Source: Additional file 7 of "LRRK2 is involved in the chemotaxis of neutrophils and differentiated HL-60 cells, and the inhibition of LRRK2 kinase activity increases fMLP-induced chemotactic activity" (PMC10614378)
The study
The authors test whether LRRK2, a large protein with kinase and GTPase domains that is partly found at mitochondria, has a role in the chemotaxis of mouse neutrophils and of HL-60 cells differentiated with DMSO into neutrophil-like cells (dHL-60). They use knockout, inducible knockdown and a kinase inhibitor.

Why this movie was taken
It is the inhibitor-treated half of a pair; Additional file 6 is the untreated control. dHL-60 cells were treated with 30 nM MLi-2, an LRRK2 kinase inhibitor, for 30 min, then filmed with the inhibitor present. Cells attached to a coverslip were placed in a Dunn chamber whose outer well held 10 nM fMLP, a chemoattractant. Single panel, transmitted light on an inverted microscope, no fluorescent marker. Coloured dots and lines are tracking overlays showing individual trajectories of selected cells. One image every 15 s for 30 min (120 frames). No clock or scale bar is visible in the frames supplied; the side of the fMLP source is not labelled.

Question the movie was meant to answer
How do dHL-60 cells move in an fMLP gradient, in speed and direction, when LRRK2 kinase activity is inhibited?

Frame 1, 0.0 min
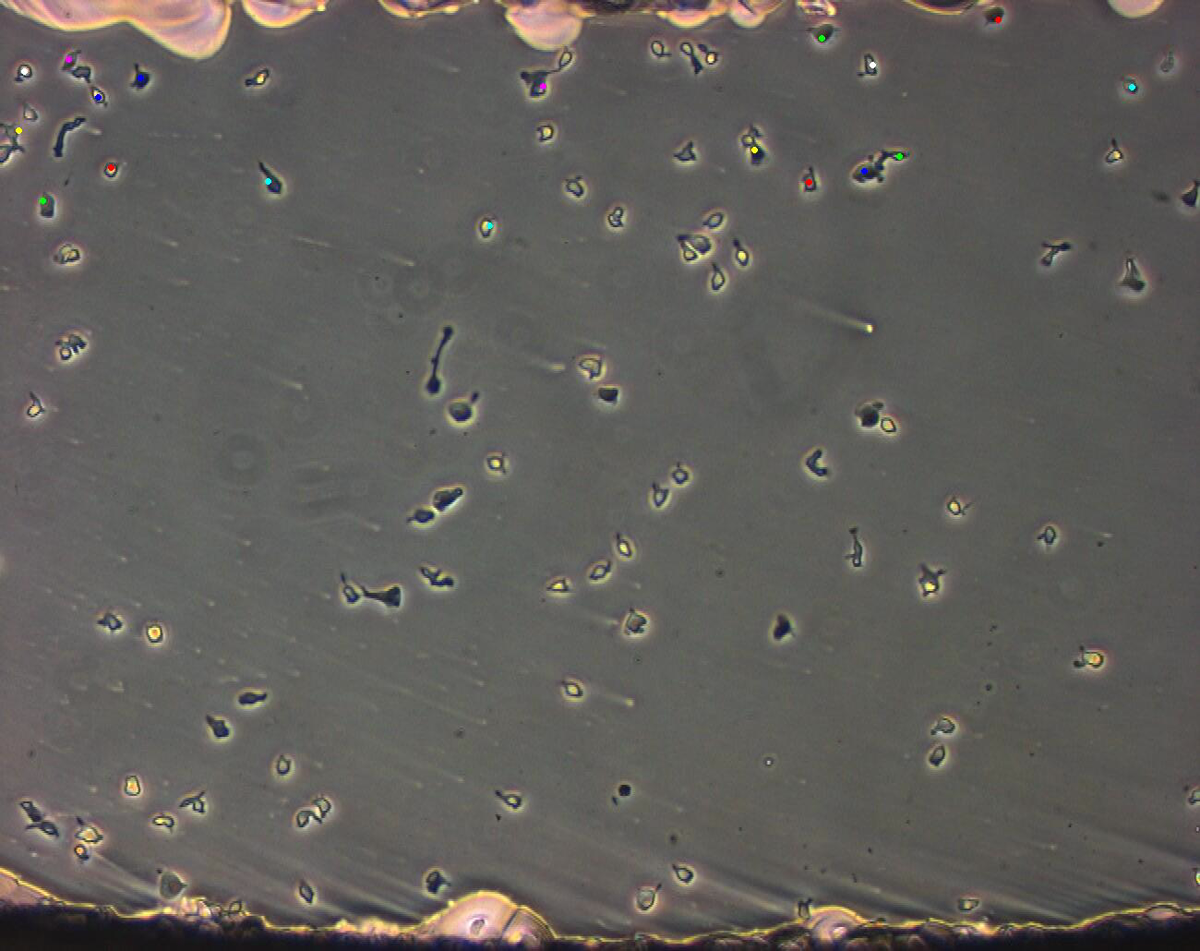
These dHL-60 cells are neutrophil-like crawlers attached to the coverslip over the bridge of a Dunn chamber, where fMLP diffusing from the outer well should form a gradient. In neutrophils generally, fMLP binds the Gi-coupled receptor FPR1. Signalling through PI3K and Rac drives Arp2/3-dependent actin growth at the front, while RhoA and myosin II contract the rear, or uropod. A cell steers by keeping its front on the side with more occupied receptors. LRRK2 kinase phosphorylates Rab GTPases that control membrane traffic, and MLi-2 blocks that activity, so the movie asks whether crawling speed, steering or both depend on it.

Many cells are already asymmetric despite 30 minutes in the inhibitor: several are pear-shaped or have a narrow tail, and some are spread and dark in phase contrast. One is drawn out into two bulky ends joined by a thin neck, perhaps because its rear is slow to detach. Others are compact and bright-edged, probably less spread. So kinase inhibition has not abolished polarity or adhesion, but the cells' long axes share no obvious direction. The tracked cells lie mostly near one edge of the bridge and have no trails yet, so neither speed nor direction can be judged.

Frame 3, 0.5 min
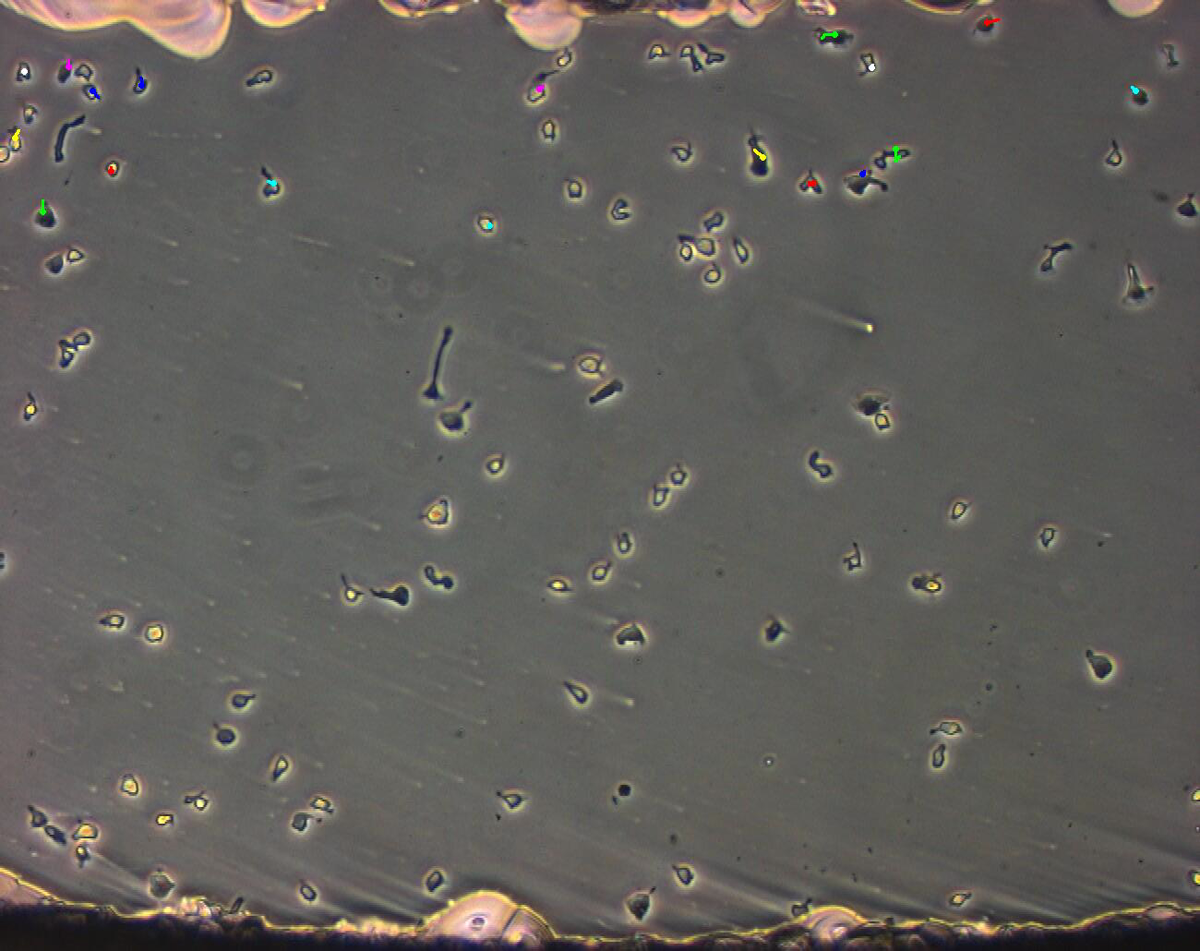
The cells are remodelling their actin faster than they are travelling, so protrusion and retraction clearly continue with LRRK2 kinase inhibited. Within 30 seconds, a compact cell near the middle of the bridge extends into a slender rod. Two bright-edged cells, one toward the far side and one near the lower edge, flatten into dark, broad-fronted bodies trailing a thin tail, probably as Arp2/3-driven lamellipodia spread over the glass. Elsewhere, two touching bodies slide together and then look like one compact, bright mass. Each had its own outline at 0 min, so two overlapping cells are likelier than a single cell contracting through myosin II.

Net movement is uneven. Several tracked cells leave trails shorter than a body length, some pointing into the bridge and others sideways, while others barely shift. The long-necked cell remains stretched, consistent with a rear still held by adhesion. Two time steps cannot separate directed migration from local shape change, so steering is still unjudged.

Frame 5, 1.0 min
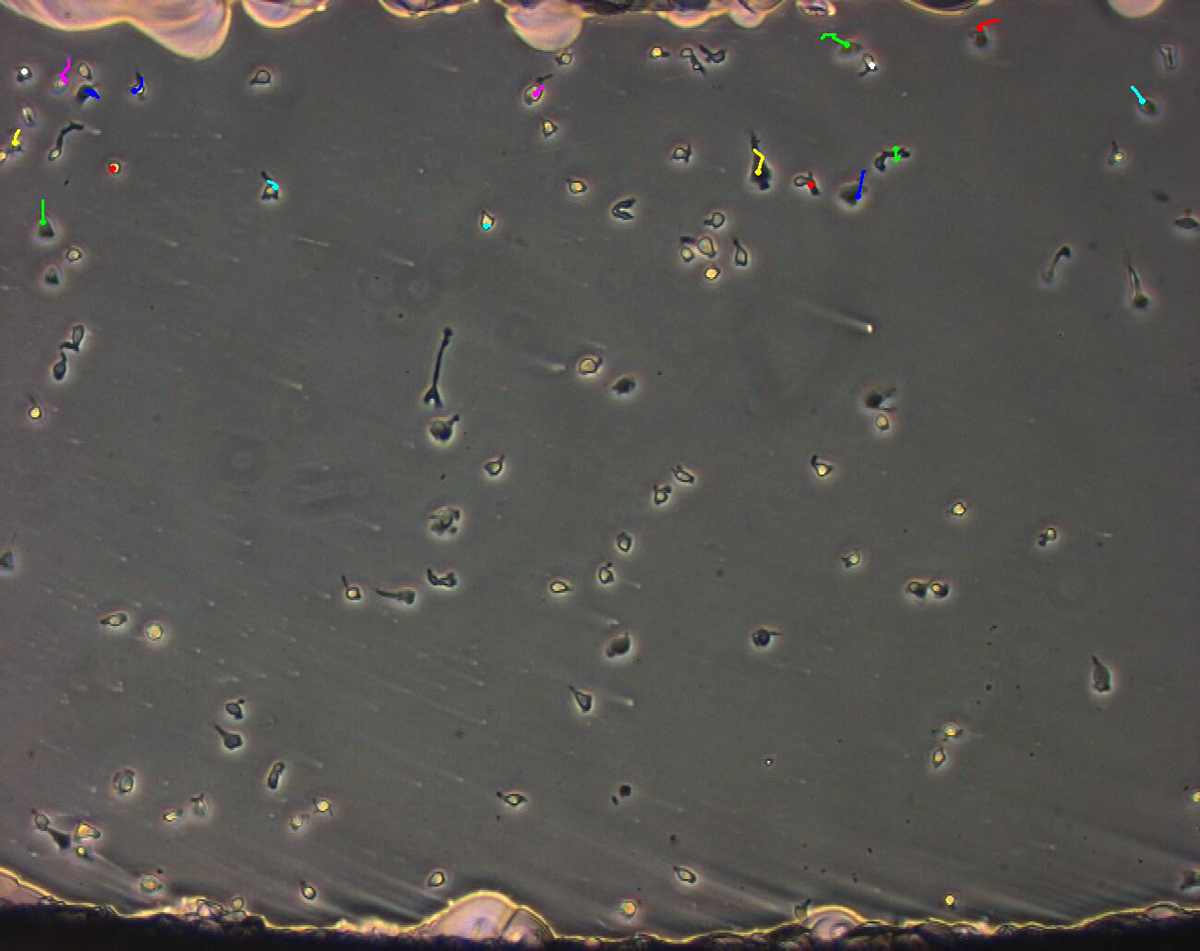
Some cells now turn shape change into displacement, so the cycle of protruding, adhering and pulling in the rear runs with LRRK2 kinase inhibited. The slender rod in mid-bridge shortens into a compact dark body at one end of its former length, as expected if myosin II retracts the rear after the front has gripped.

A shared direction is beginning to show. Several tracked cells have moved about a body length into the bridge, away from their nearby edge, and several untracked cells farther in have broad fronts on that same side and thin tails behind. This hints at steering by fMLP, but the source side is unlabelled and one minute is short.

The population remains mixed: compact bright cells and the long-necked cell hardly advance. The broad-fronted cell near the lower edge has rounded up again, so its spreading was transient. Another bright cell is now flattening with dark, ruffled lobes.

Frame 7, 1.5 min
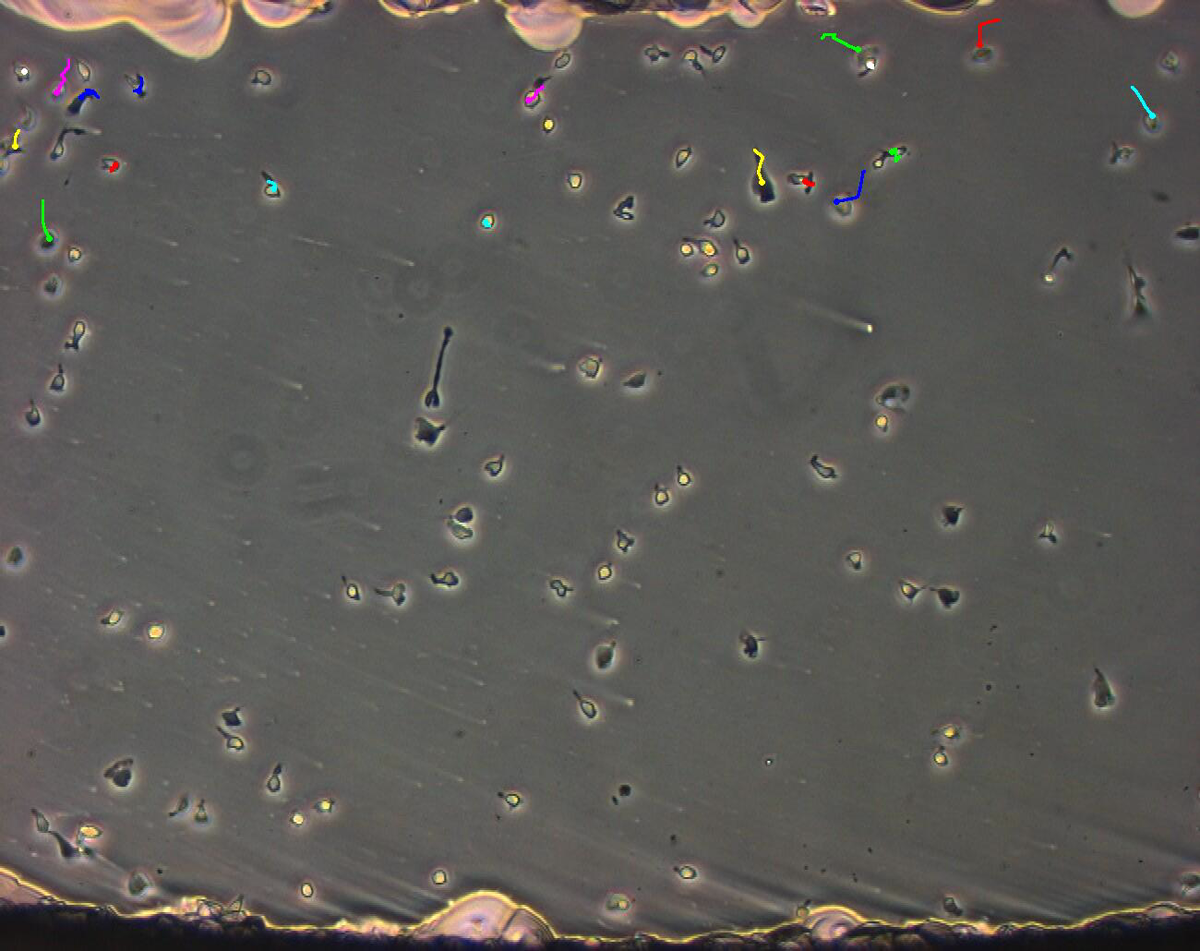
Crawling persists with LRRK2 kinase inhibited, but direction is set cell by cell. Several tracked cells continue into the bridge, while one broad-fronted cell turns sharply sideways in the last 15 s. Its Rac- and Arp2/3-driven front has probably weakened on one side and regrown on another. Farther in, untracked spread cells also drift sideways, so the shared direction is a tendency at most, and neither the turns nor the drift can yet be attributed to the inhibitor.

Cells keep switching between compact and spread states: one bright cell deep in the bridge flattens into a dark, angular body, and another lengthens into a rod. Two neighbours that were nearly touching move apart, so contact does not hold them together. The ruffled cell noted earlier now shows a dark and a pale lobe, and may be two overlapping cells. The long-necked cell stays stretched although its forked end narrows, suggesting that its ends are active but its adhesions still hold. Several compact cells barely move.

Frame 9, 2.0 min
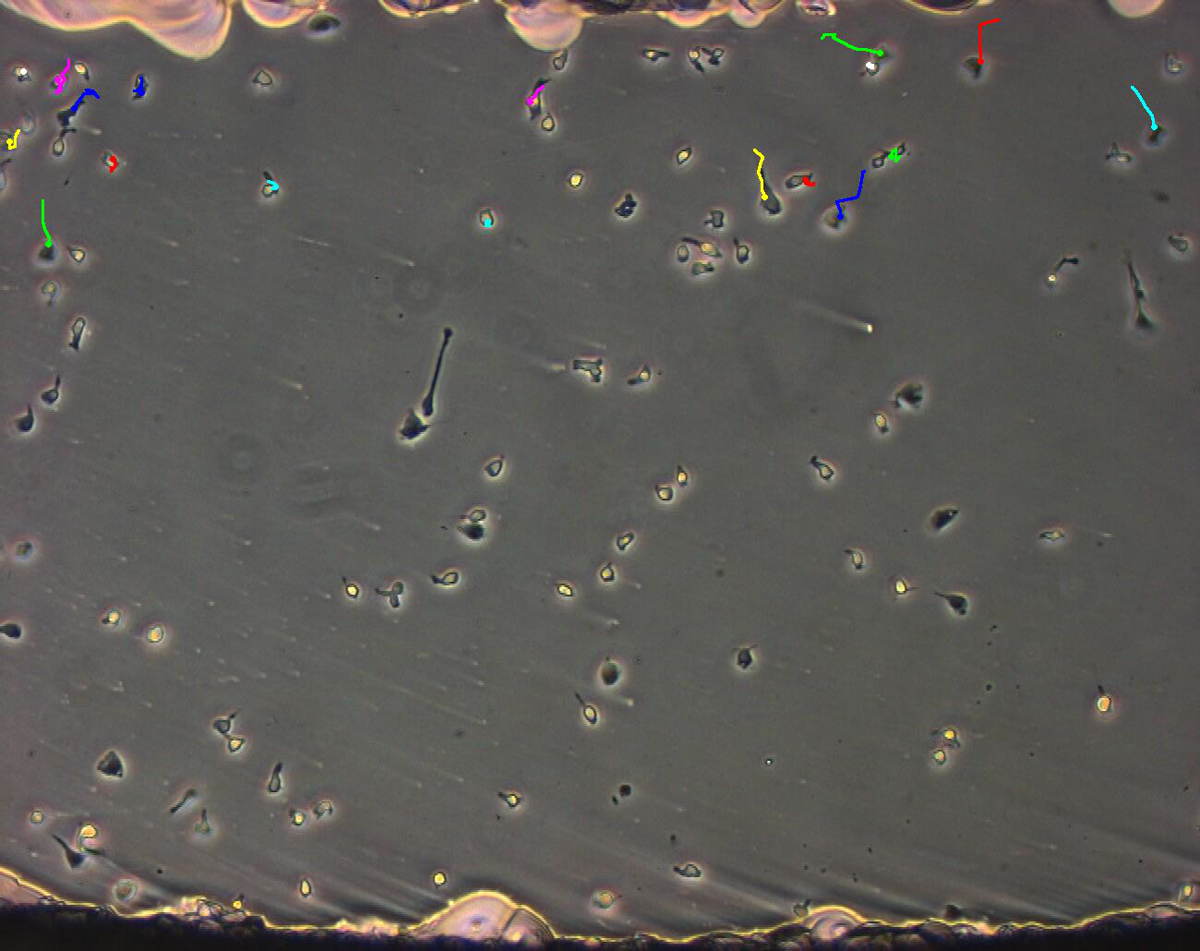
Steering looks more persistent than it did 30 seconds ago. The broad-fronted cell that had turned sideways resumes its advance into the bridge within one time step, so its front was probably redirected by the gradient, although chance re-polarization would look the same. Several other tracked cells advance the same way, as do some untracked cells farther in, two of them with tails trailing behind. Front–rear polarity therefore still works with LRRK2 kinase inhibited, but one tracked cell near the edge keeps moving sideways and several compact cells barely move.

Near one side of the field, a large spread cell rounds up within 15 s into a bright body with a short tail, probably through myosin II contraction with loss of adhesion. A stretched cell nearby gathers its bulk at the leading end while its long tail stays anchored, so protrusion is outpacing rear release. The long-necked cell's far end also stays fixed; its nearer end now touches a spread neighbour, which has moved alongside.

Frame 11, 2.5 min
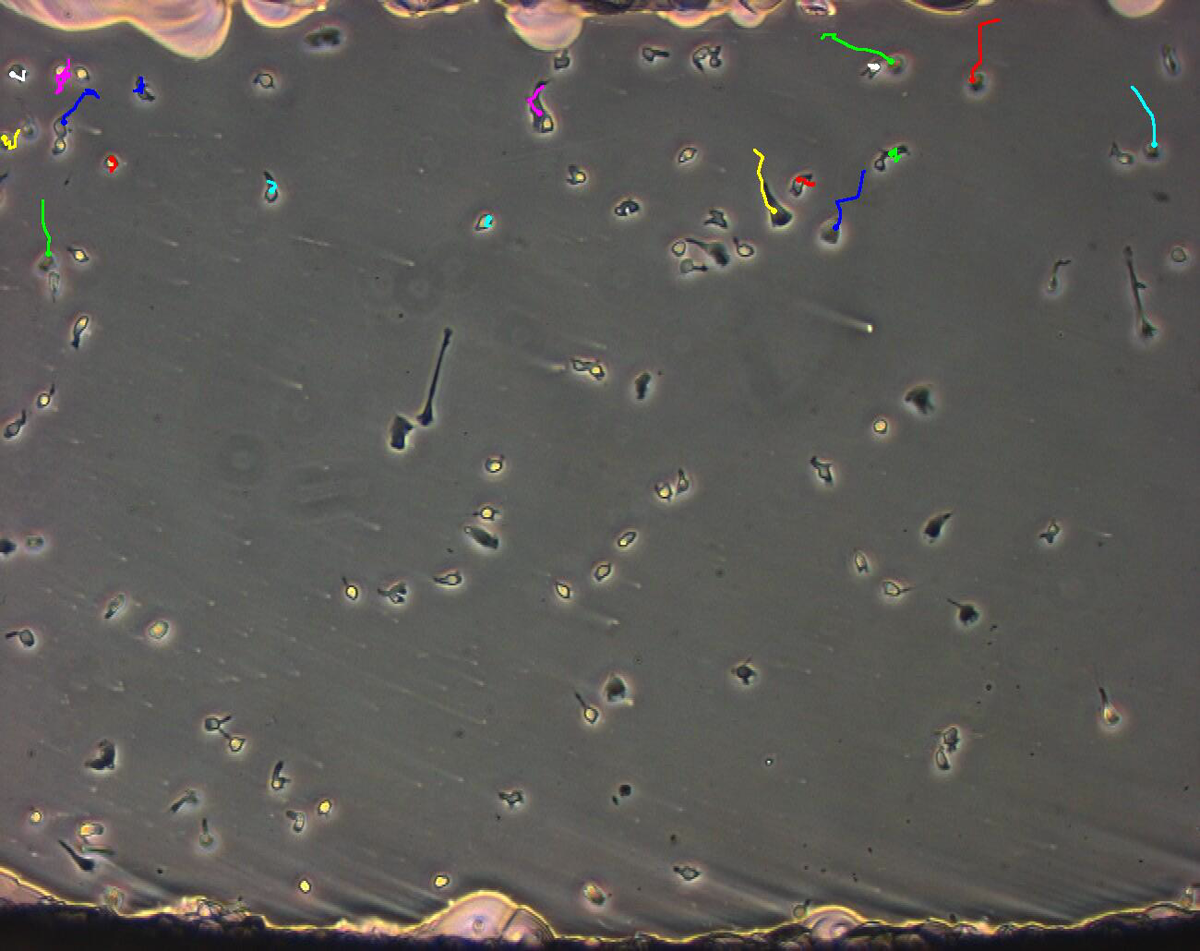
The spread cells keep crawling deeper into the bridge, while most compact cells hold position, so the differences in speed appear to follow how well each cell has spread and gripped the glass. The broad-fronted cell that turned earlier keeps to its corrected course, and its neighbour advances with a wide front and tapered tail. Several untracked spread cells advance the same way, but one near the far edge moves backward and one tracked cell is still travelling mostly sideways. The shared bias is stronger but still incomplete.

Compact cells can rejoin the crawlers quickly with LRRK2 kinase inhibited. Within 15 s a bright cell in the central cluster flattens into a dark front with a tail, probably by renewed Arp2/3-driven spreading. The cell that had rounded up near one side flattens and moves forward, stretching its tail, so its contraction was transient. The ruffled mass in mid-bridge resolves into a dark, spread cell drawing away from a compact, bright one, so it was two cells.

The long-necked cell's neighbour pulls away, so their contact was brief. The neck's far end remains fixed, as does the anchored tail of the other stretched cell, consistent with slow rear release.

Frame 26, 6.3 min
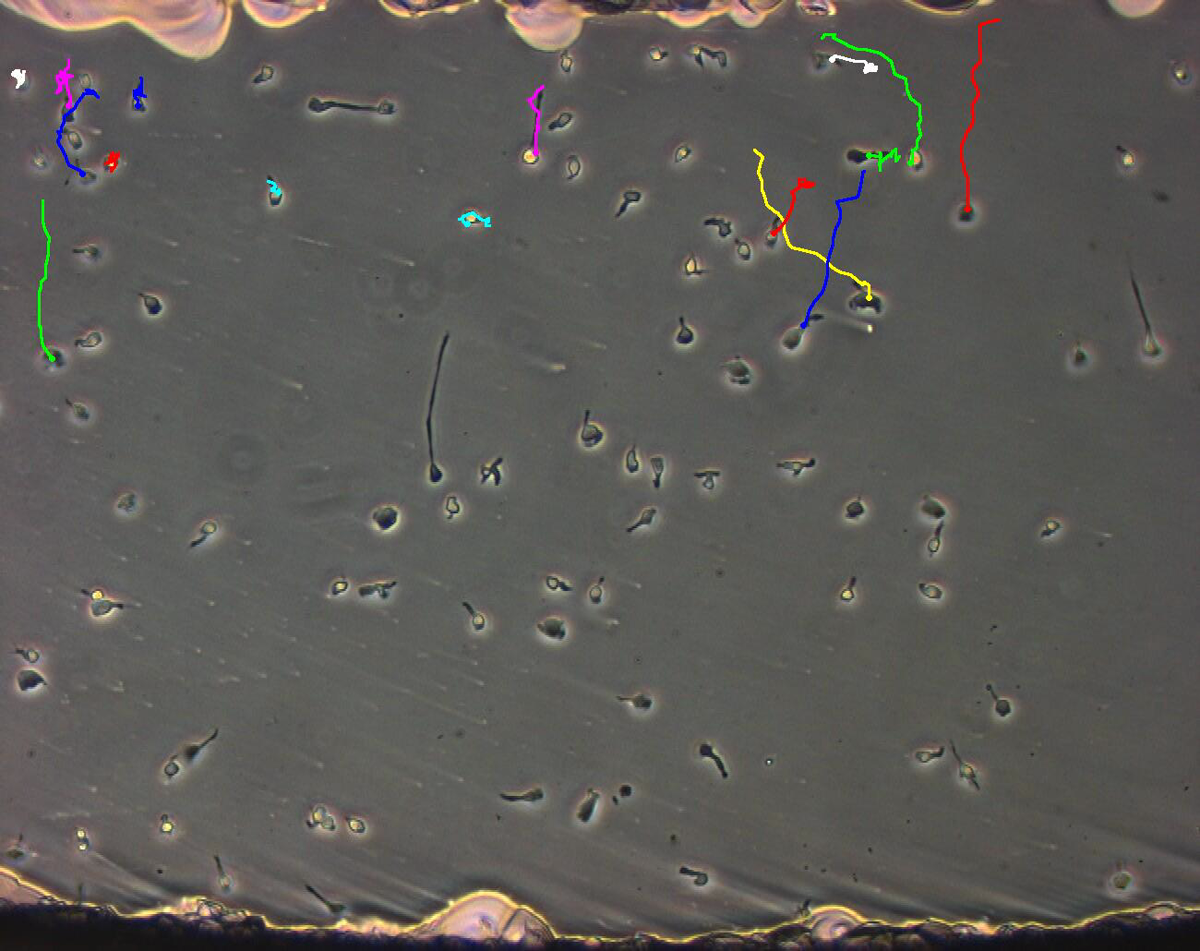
The directional bias now looks sustained. Over nearly four minutes with LRRK2 kinase inhibited, several tracked cells hold paths into the bridge, the straightest covering about five body lengths, and many untracked spread cells advance the same way. Because compact cells beside them stay put, this is active crawling rather than drift, so the side they approach is probably the fMLP source.

Steering remains imperfect. One broad-fronted cell veers sideways, meets a tracked neighbour and crosses its path before turning inward again; its turn began before contact, so collision alone does not explain it. Another starts sideways but curves inward. Slowness is not fixed either: a tracked cell that had jittered in place sets off after about 4.5 min, and a compact untracked cell spreads and joins the advance.

The long-necked cell's leading end advances while its far end stays anchored, thinning the neck, so traction outpaces rear release. Near the starting edge, another dumbbell-shaped cell, or joined pair, stretches sideways. Whether the inhibitor alters speed needs the control.

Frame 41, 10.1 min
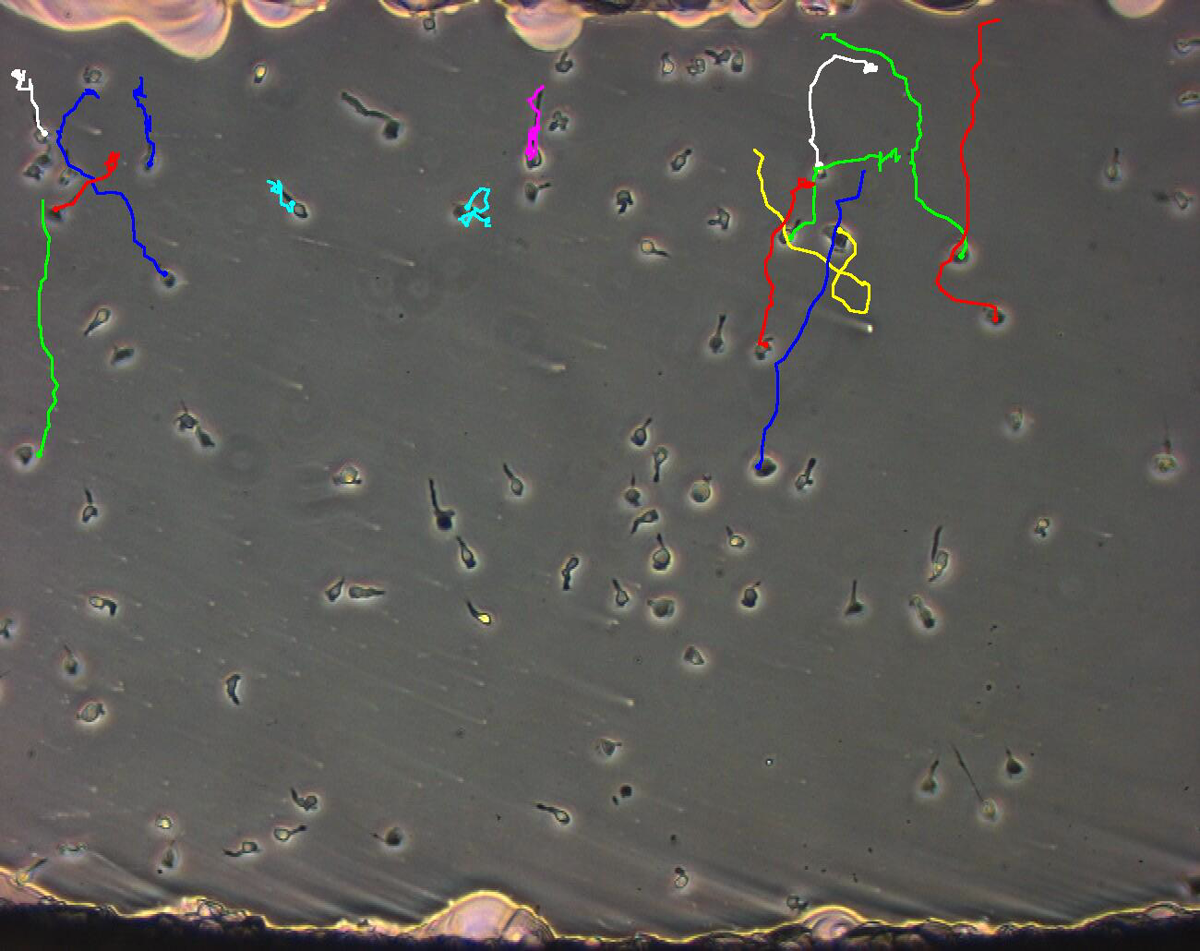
Gradient bias persists under MLi-2, but cells differ in how well they hold it. Several tracked cells press on into the bridge, and several that had hardly advanced set off inward at different times. Slowness is therefore often a pause, probably ended when a dominant actin-rich front forms.

Steering still fails in places: the cell with the straightest earlier path turns sideways after about 8 min, and the veering broad-fronted cell loops back toward its starting edge. It keeps moving through the curve, suggesting its existing front swung round rather than motility stopping. Weak gradient sensing or random turning could explain this; the inhibitor's role needs the control.

Rear release now catches up. The mid-bridge long-necked cell's trailing end creeps forward and its neck shortens severalfold, probably through adhesion loss and myosin II contraction. The dumbbell near the starting edge gathers into one bulky end, favouring a single cell. Near the far edge, another cell's tail instead lengthens from a fixed end, so release remains variable.

